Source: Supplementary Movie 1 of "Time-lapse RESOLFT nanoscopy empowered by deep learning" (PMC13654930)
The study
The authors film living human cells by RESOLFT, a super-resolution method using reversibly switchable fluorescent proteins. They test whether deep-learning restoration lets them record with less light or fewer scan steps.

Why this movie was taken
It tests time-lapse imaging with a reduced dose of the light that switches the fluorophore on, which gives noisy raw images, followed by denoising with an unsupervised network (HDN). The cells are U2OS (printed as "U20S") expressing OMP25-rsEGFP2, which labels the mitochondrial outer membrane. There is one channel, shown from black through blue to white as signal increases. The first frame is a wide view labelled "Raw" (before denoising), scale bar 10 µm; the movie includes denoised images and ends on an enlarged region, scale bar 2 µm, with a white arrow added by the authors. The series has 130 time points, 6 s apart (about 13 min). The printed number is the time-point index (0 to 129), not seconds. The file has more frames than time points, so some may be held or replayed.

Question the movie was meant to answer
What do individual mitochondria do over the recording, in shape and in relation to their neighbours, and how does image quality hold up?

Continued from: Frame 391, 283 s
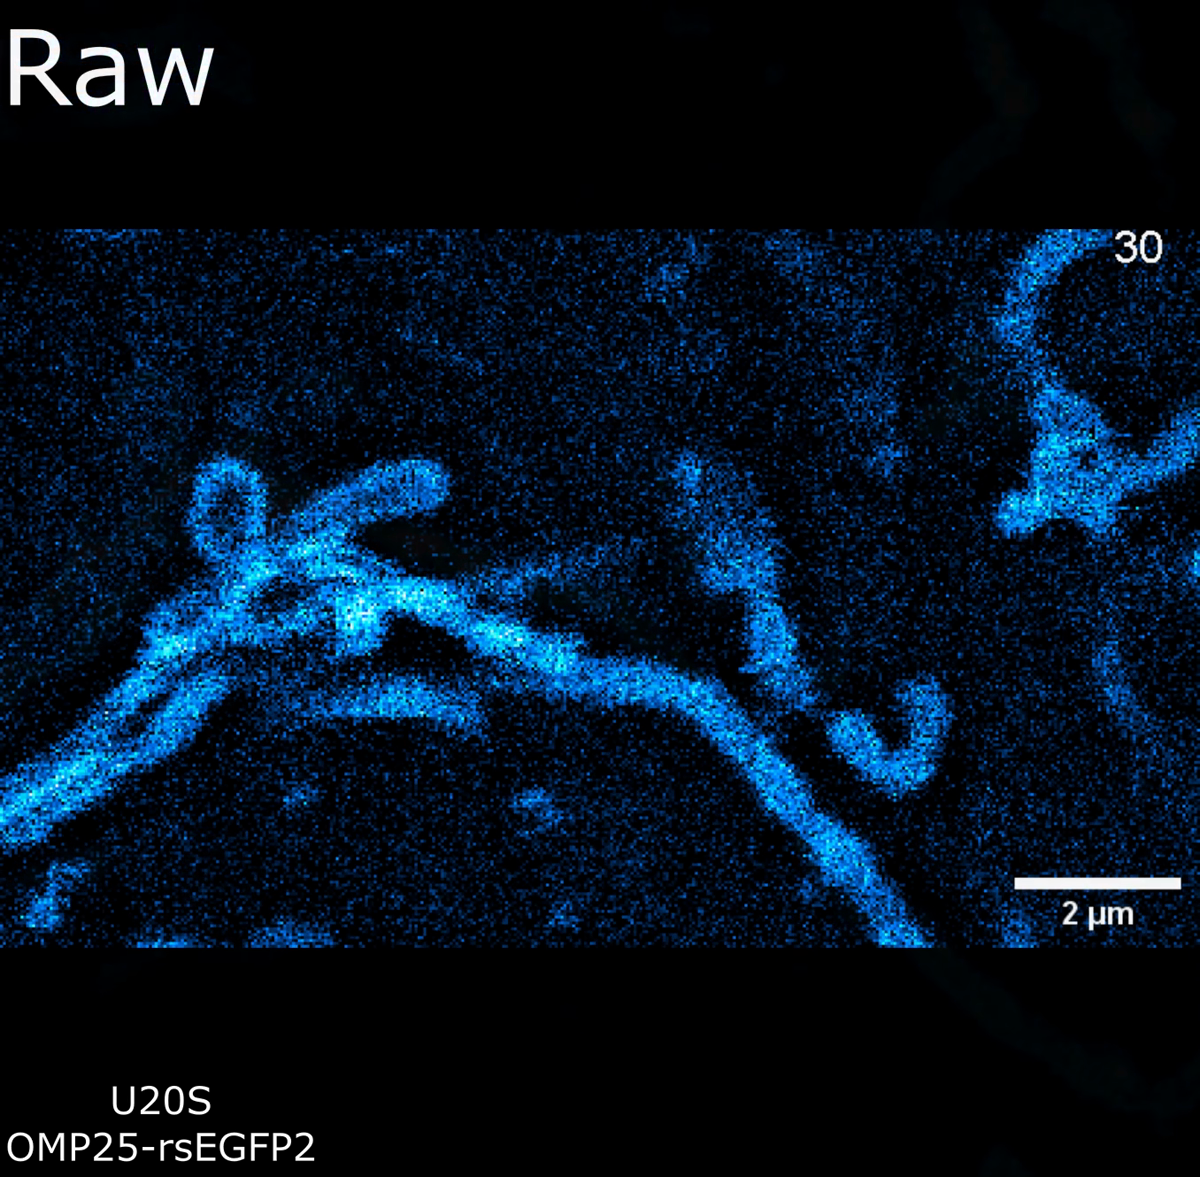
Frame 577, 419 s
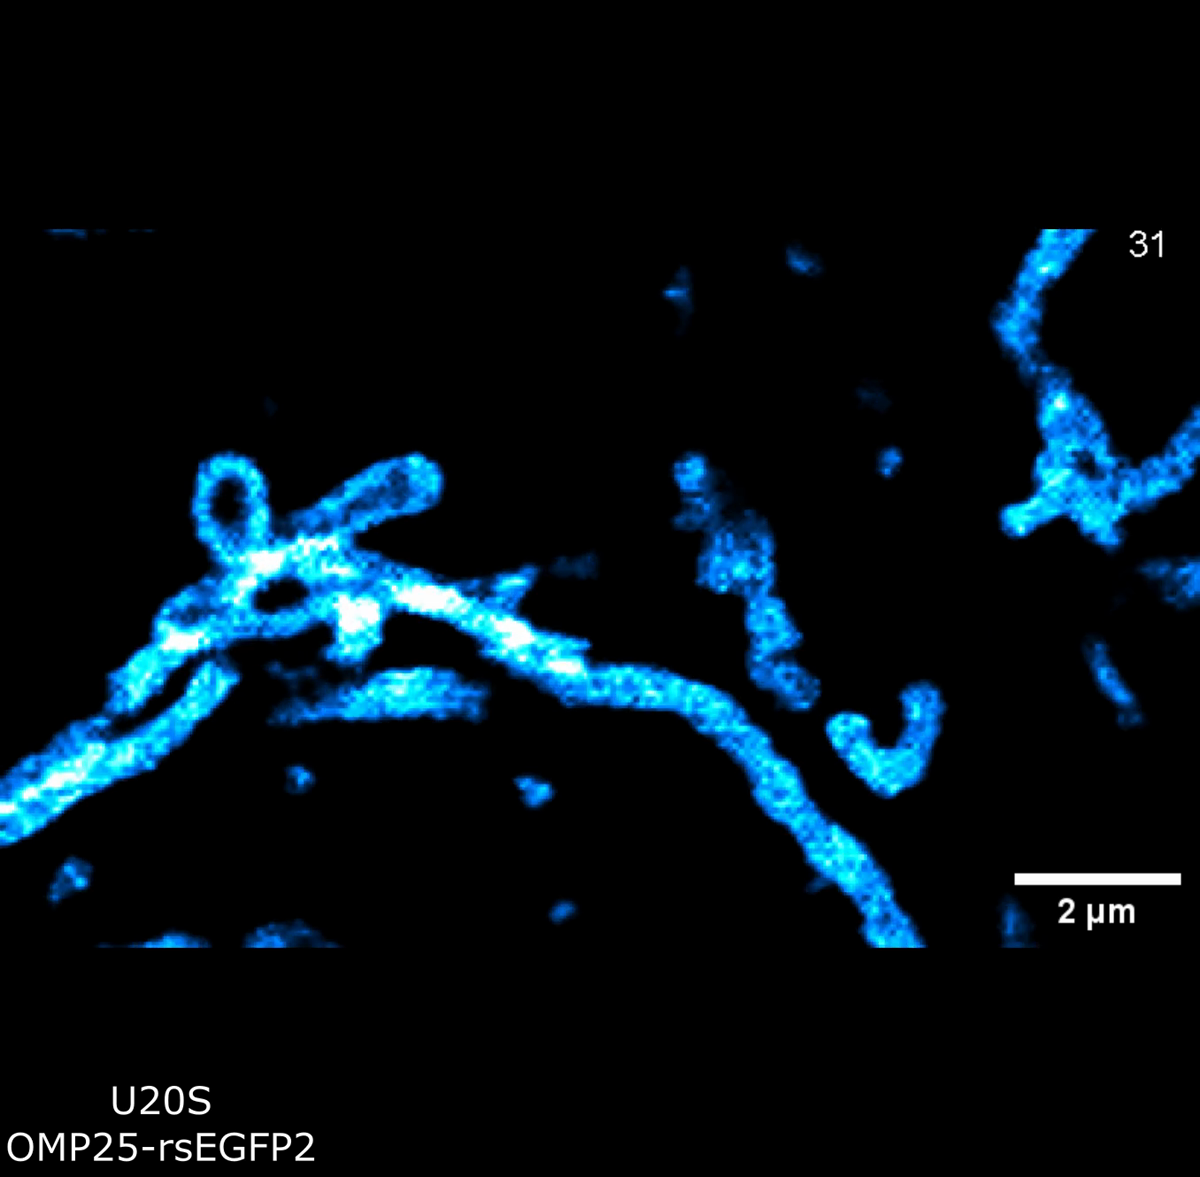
One strand of the nuclear-rim cluster may be parting. The counter has advanced only from 30 to 31, so this is about 6 s of cell time despite the long held display. At time point 30, raw and denoised, the upper of the two strands below the loop runs unbroken into the bundle, while the lower one ends freely; at 31 a narrow dark cut crosses most of the upper strand's outer-membrane signal near its base. The tubule is bright and in focus, so this is not simple dimming. One step cannot tell a DRP1 cut from a strand that only overlapped the bundle and slid; if the ends draw apart over later time points, division gains support.

The faint process from the cluster has not lengthened but become a short stub with a dim fragment beyond it, so outward motor pulling is not supported; it retracted, broke or left focus. The loop keeps its closed outline and dark centre, while the curved tubule above the star straightens.

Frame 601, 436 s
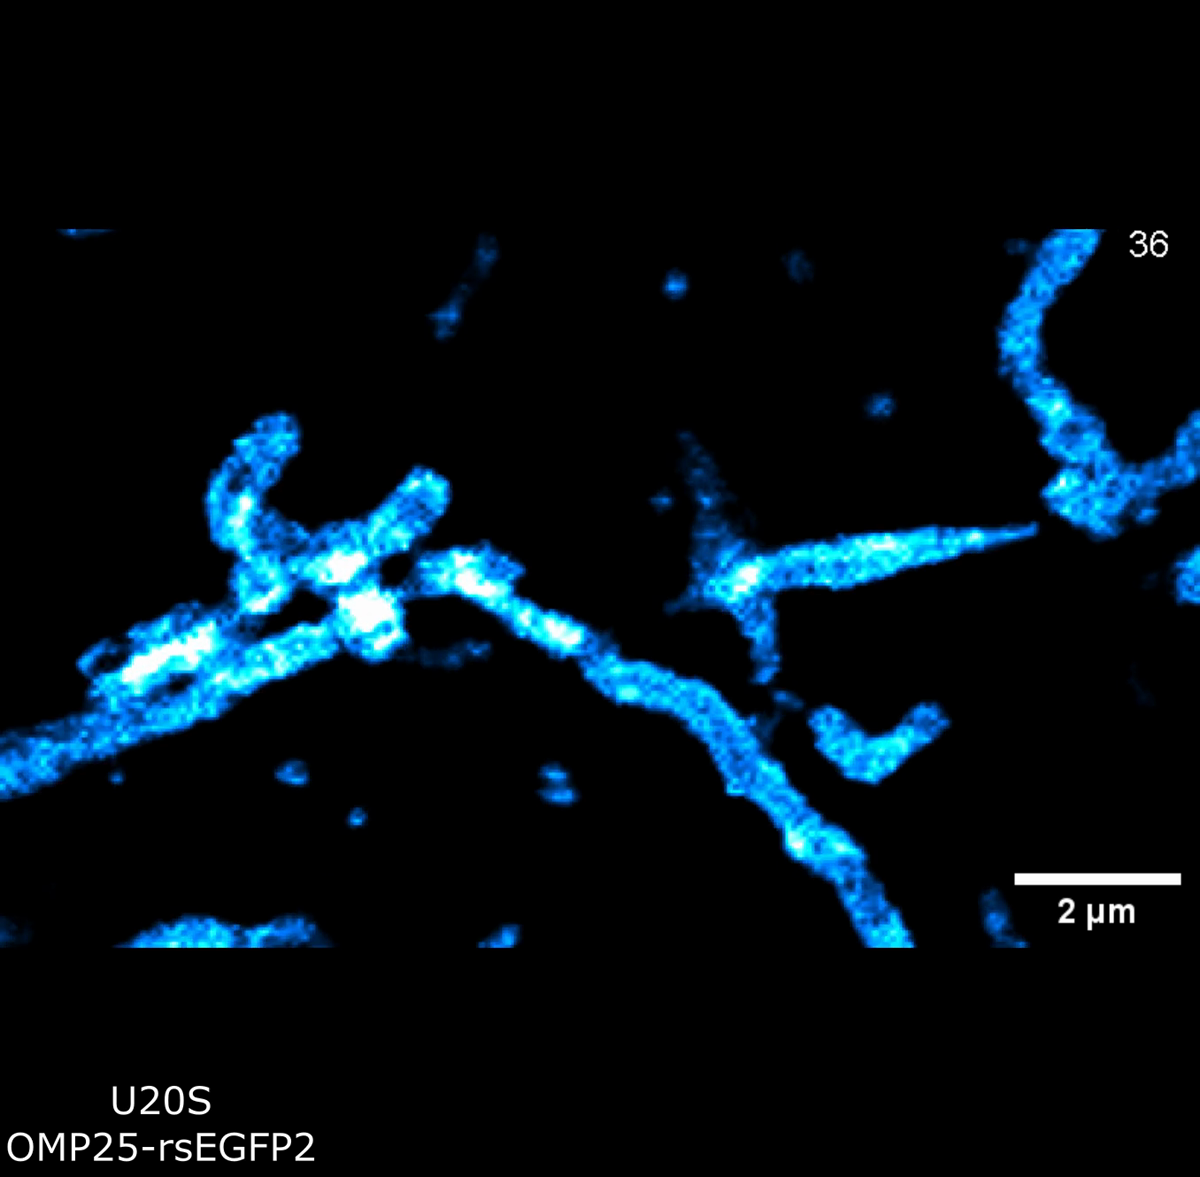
A mitochondrion is probably being drawn into a tubule. The rod above the hook sprouts a short spike at time point 35, and by 36 a tapering process nearly 4 µm long reaches almost to the star-shaped mitochondrion. Advance near 0.4 µm/s and a thin tip fit motor pulling along a microtubule, probably by kinesin or dynein; a tilted tubule entering focus could look similar, and contact is not established.

The nuclear-rim loop narrows steadily until its labelled walls come together, then becomes a curved, blunt finger. No side of the ring opens first, so this favours a swollen end relaxing over a bent tubule uncurling.

The cut in the cluster's upper strand closes at 32 and opens again by 34, when the two strands exchange roles: the upper ends almost freely, while the lower, a free end until 33, joins or overlaps the cluster. So fast a swap fits sliding, overlapping tubules at least as well as fission and fusion. At 36 a new gap partly separates the cluster from the long mitochondrion, a fresh fission candidate if it widens.

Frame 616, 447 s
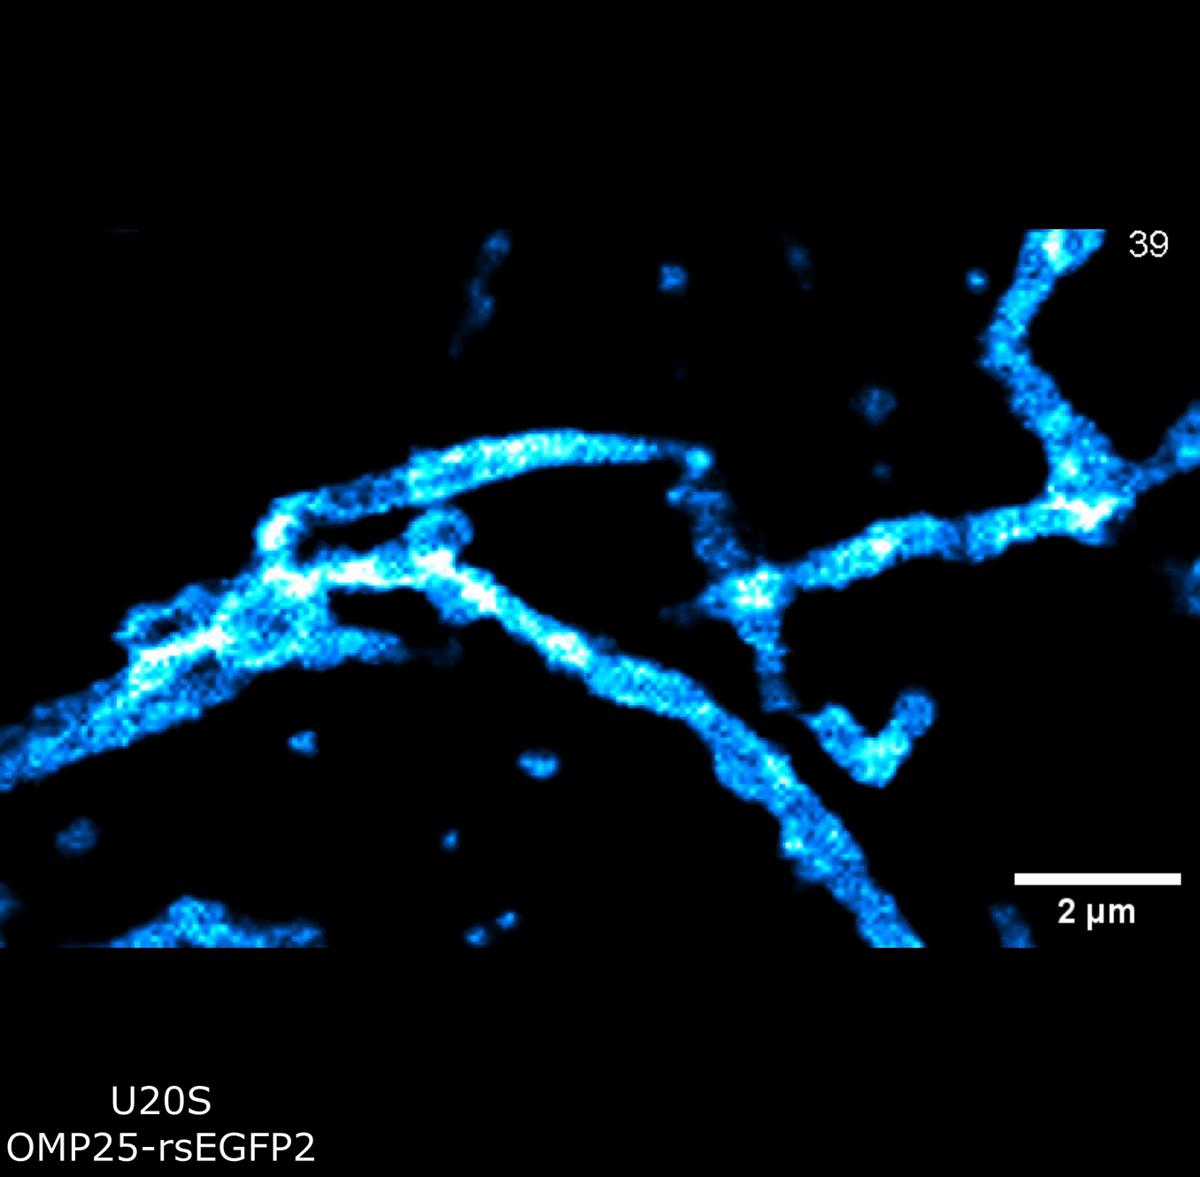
Two mitochondria are extending tubules across open cytoplasm, linking the nuclear-rim cluster toward its neighbours. The blunt finger left by the former loop swings over and lengthens, its tip advancing about 5 µm in 18 s to meet the faint upper arm of the rod above the hook at time point 39. That is roughly 0.3 µm/s, with the tip leading and the base still in the cluster, which fits kinesin or dynein pulling membrane along a microtubule. Its split, streaky outline at 37 probably records movement during the scan.

The rod's tapered process reaches the star-shaped mitochondrion by 37. The contact persists and the narrow tip fills out to near tubule width by 39, making fusion more plausible than passing contact. Only mixing of contents could prove it, and a dim band across the bridge at 39 may be a constriction. The rod's lower end also touches the small hook faintly at 38-39.

The fission candidate I flagged at 36 fails: that gap narrows, then closes by 39. The second blunt finger of the cluster shortens meanwhile to a small rounded knob at the junction. Reattachment or overlap would look alike.

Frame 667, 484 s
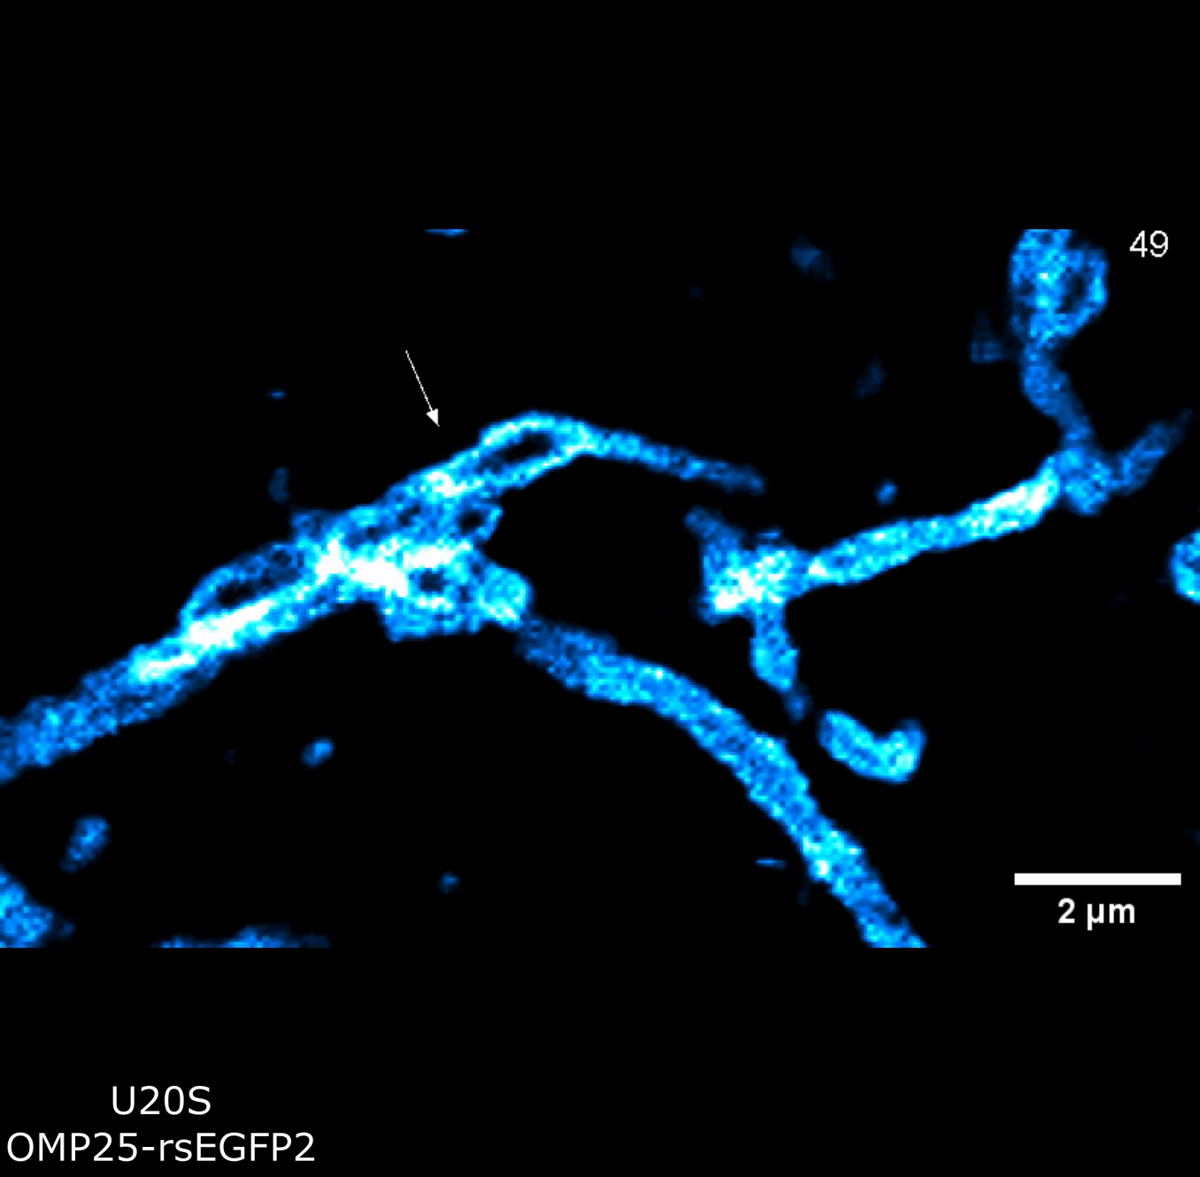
The nuclear-rim mitochondria form a new cross-link while losing an older contact. The knob at the cluster's junction lengthens toward the overlying finger, touches it around time points 41-42 and becomes a distinct bridge by 44. By 47 the finger's base has folded down onto the cluster, and the two remain joined near the authors' arrow. Joining for some 40 s is compatible with mitofusin-mediated outer-membrane fusion, but crowded tubules lying over each other would look the same.

Beyond the bridge, the finger encloses an elongated dark space at 49, either a locally widened tubule or two strands side by side. Its tip loses the upper arm of the rod above the hook by 47, so that contact was reversible. The rod's bridge to the star-shaped mitochondrion lasts, and its dim band disappears, weakening my constriction suggestion.

The long mitochondrion narrows beside the cluster from 41, almost parts at 43, fills again by 46 and dims once more by 49, when the cluster side has a rounded end. Such a reversible waist shows constriction or shifting focus, not completed fission. The star's upper arm also ends in a new ring, probably local swelling or curling.

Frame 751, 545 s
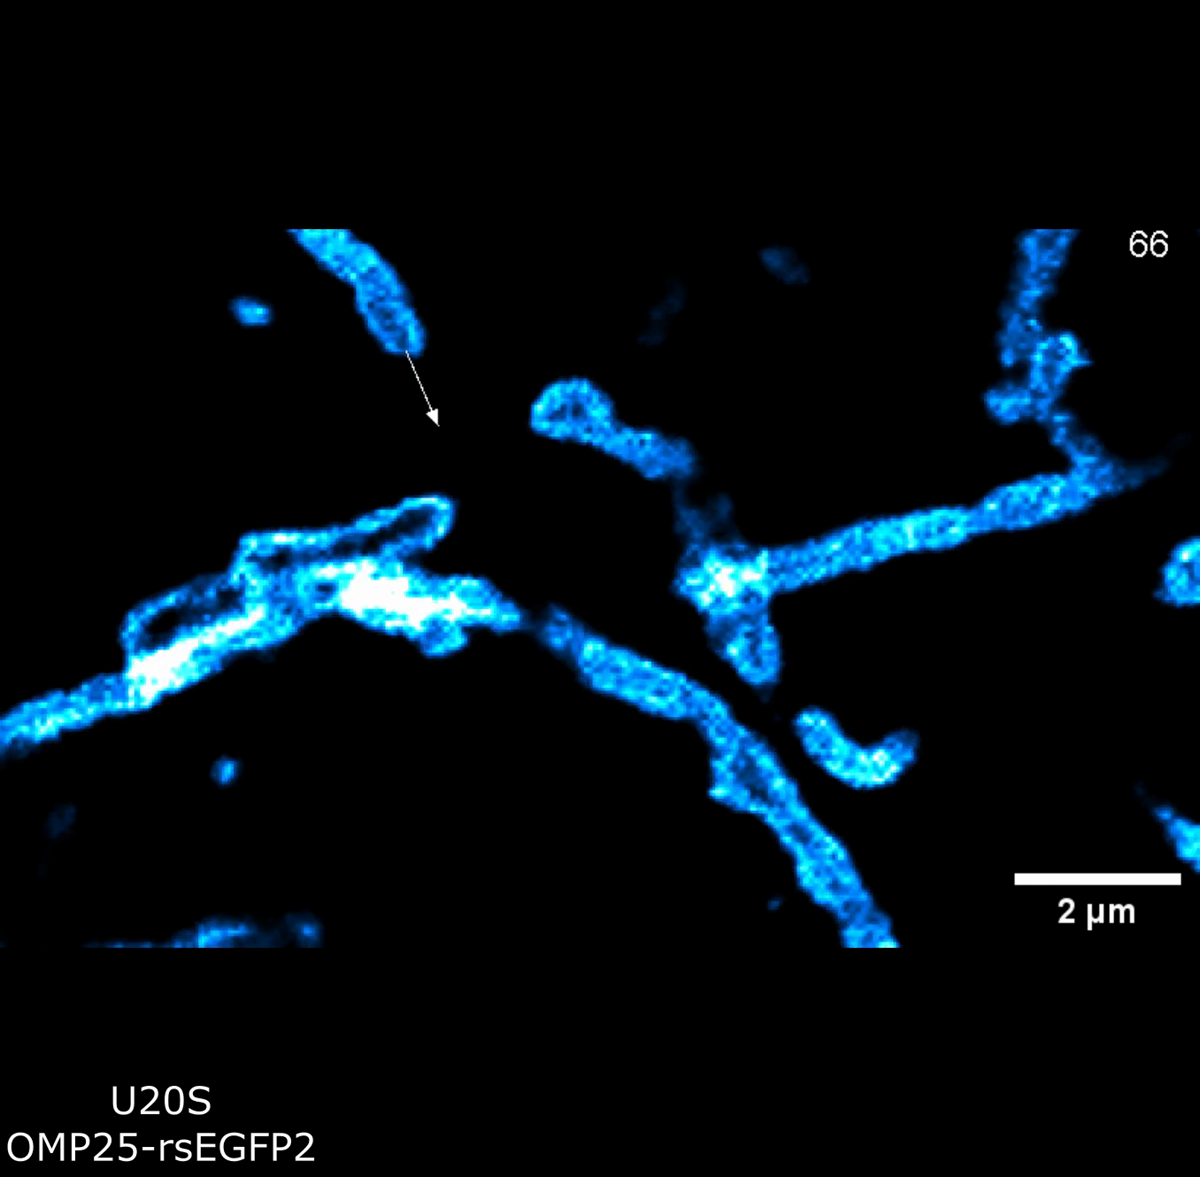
The finger next to the arrow now breaks and rejoins repeatedly. Its elongated dark space closes by time point 52, a narrow, twisted-looking waist forms by 55, and at 57 two blunt, membrane-rounded ends face each other with only a trace between. A break at a waist in a bright, focused tubule fits DRP1 constriction, though DRP1 is unlabelled and overlapping mitochondria slipping apart remain possible.

The ends then join again at 58-59, almost as strongly as before, stand apart at 60-61, touch at 62, are linked at 63, and are about 1.5 µm apart at 66. Fission followed by fusion, and the reverse, are both common in HeLa cells (PMC3359327), so this may be true refusion; an unseen tether or mere touching would look alike without a matrix marker. The outer piece ends up joined only faintly to the upper arm of the rod above the hook, so it may be changing partners.

The cross-link from the knob is no longer distinct by 55, so it did not last. The waist in the long mitochondrion opens completely at 58, then a weak thread spans it again, so it has not finally divided either. The star arm's ring collapses into an irregular tubule.

